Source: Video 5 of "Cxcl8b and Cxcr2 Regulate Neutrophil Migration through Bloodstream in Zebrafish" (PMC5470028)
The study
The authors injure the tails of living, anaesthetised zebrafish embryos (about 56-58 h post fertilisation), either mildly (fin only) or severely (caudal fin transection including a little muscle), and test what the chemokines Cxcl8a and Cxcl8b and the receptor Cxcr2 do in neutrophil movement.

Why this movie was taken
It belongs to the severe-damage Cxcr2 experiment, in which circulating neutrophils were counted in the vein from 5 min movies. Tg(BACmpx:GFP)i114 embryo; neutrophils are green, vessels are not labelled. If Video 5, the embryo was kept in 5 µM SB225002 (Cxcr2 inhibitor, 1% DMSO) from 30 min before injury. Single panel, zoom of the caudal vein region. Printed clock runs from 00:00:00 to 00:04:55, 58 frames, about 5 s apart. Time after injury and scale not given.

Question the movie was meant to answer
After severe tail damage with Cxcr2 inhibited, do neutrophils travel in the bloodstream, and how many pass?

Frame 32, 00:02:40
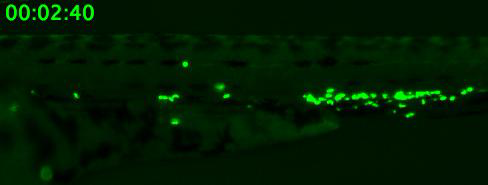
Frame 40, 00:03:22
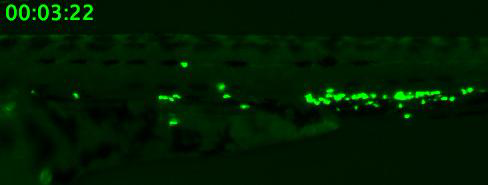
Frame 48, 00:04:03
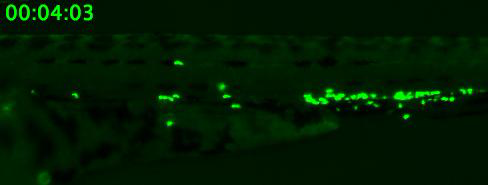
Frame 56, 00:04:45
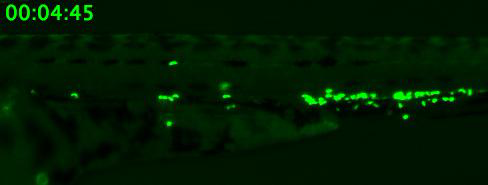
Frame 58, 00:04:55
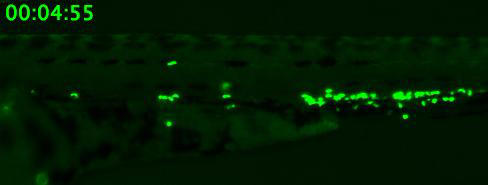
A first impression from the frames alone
Several widely separated neutrophils make their main headward step in the same minute. From about 03:12 to 04:09 five cells far apart all shift headward, one of them also ventrally. The rounded dorsal cell polarises and starts its run. The small vein-level cell makes its fastest advance. The cell over the yolk extension moves after minutes of near rest. The blurred head-end yolk cell and the large out-of-focus round body over the yolk also step. By about 04:09 all except the dorsal cell have slowed or stopped. Nearby neutrophils along the axial vessels and the pigment landmarks hold still, so whole-embryo drift does not explain it. The notes describe these cells one by one and do not mention the shared timing. Inference: a tissue-wide cue (a diffusing wound signal, a pressure or flow change), a local yolk shift carrying the yolk cells, or coincidence among five cells.

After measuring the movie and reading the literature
Apparent synchronised neutrophil step is probably coincidence
In one five-minute film of a wounded zebrafish embryo, three of the five named immune cells happened to move fastest toward the head within about a minute of each other, but most cells peaked at other times, one went the other way, and independent stop-and-go wandering explains the overlap well enough.

The tests that would settle a body-wide cue (more inhibited embryos, a signalling reporter, a flow recording) cannot be run here. What follows concerns one embryo and one window.

The movie shows a tail-wounded zebrafish embryo with most green neutrophils in the caudal niche and a few scattered along the trunk and yolk. The first reader saw five scattered cells make their main headward step between 03:12 and 04:09.

The movements are real: 2 to 10 pixels headward, against about 0.6 pixel or less for stationary cells. Yolk texture near the yolk cells moves 0.2 pixel or less, and there is no frame jump.

The shared timing holds for 3 of 5 cells. The yolk-extension cell steps at frames 38-46, the vein-level cell is fastest at 42-47, and the dorsal cell sets off at about 42. But the vein-level cell was already running, and the dorsal cell does not stop. The head-end cell moved more in the preceding minute, and the round body drops ventrally in two bouts. A sixth cell, left out, travels 21 pixels toward the tail and pauses in the window.

Against time-shifted tracks, the five cells give p=0.05-0.07 for headward velocity and 0.22 for speed. Thirteen motile tracks, corrected for one doubtful and one missing track, give 0.29 and 0.88; only 3 of 13 have their speed peak in the window. Planted alignment is detected in every set tried.

One result goes the other way. Cells outside the niche, scored by signed headward velocity, align on this window at p=0.009-0.023, and hand-tracked sets reach 0.007-0.022. Part of that score is the tailward cell's pause, the sets were chosen after the claim, and speed in the corrected set is unremarkable (0.66). It keeps weak coupling open; it does not establish it. In f9, the probable damaged control, nothing aligns (p=0.45-0.94), although planted alignment is found there.

f12 is the same recording with an arrowhead following one passing cell, matching the 'Video 5 tracking' caption; it is not a replicate.

The paper counts neutrophils and does not analyse tracks or timing (Fig 4; Figs 1, 2, 5, 6). It does mention Cxcr2-independent neutrophils moving other than toward the wound. The nearest published result is synchronous motion toward laser wounds (PMC7372224), a different situation; short-term correlated random walks are described in PMC3413999.

My reading, about 85%: independent wandering with three overlapping bouts noticed afterwards. A body-wide cue is about 5%.

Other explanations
1) Tissue-wide cue (wound signal, pressure, flow), about 5%. For: 3 of 5 named cells peak close together; signed velocity outside the niche p=0.009-0.023. Against: 20% points of late displacement spread over frames 33-43; only 3 of 13 speed peaks in the window; speed p=0.66-0.88; one cell goes tailward; no repeat in f9. Mechanism untested. 
2) Whole-embryo drift, <2%: static cells and pigment move <0.7 px. 
3) Local yolk movement carrying the two yolk cells, about 2%: yolk texture shifts <=0.2 px in each interval while the cells move several px, at different times. 
4) Venous flow pushing the vein-level cell alone, about 30% for that cell: it lies near the path of the authors' headward arrowhead in f12; vessels unlabelled, untested; does not explain the dorsal or yolk-extension cell. 
5) Focus or compression: minor; the vein-level cell brightens into view at about frames 29-37, so its early track is less sure, but its later run is clear.

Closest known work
PMC7372224 (opened in passages), nearest: synchronous directional neutrophil motion after laser wounds in zebrafish, radial speed peaking at 15 min. Same: population speed as a measure of synchrony. Differs: toward and at the wound; here a few cells far off, moving away from the tail. Nothing established is left as new here, since synchrony is not shown.
PMC3413999 (opened in passages): correlated random walk over short times, with a warning that short-term correlations can be misread as bias. Same: supports wandering as the null; differs: reverse migration, not synchrony. 
PMC5470028 (opened): Cxcr2-independent migration not toward the wound; no timing. 
PMC12916771 (search opening only): about 50 um/s osmotic wound signal to vessels; possible mechanism only.

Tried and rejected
Drift, yolk registration and splice check, repeated on yolk crops beside the cells; tracking of 10 hand-seeded cells; shuffle tests on 5, 6 and 7 cells; automatic linking in main and f9; leave-one-out and planted alignment; unsigned speed, peak counts and planted alignment for the automatic sets in both embryos; set corrected for one doubtful track and one missing cell. f12 rejected as a replicate.

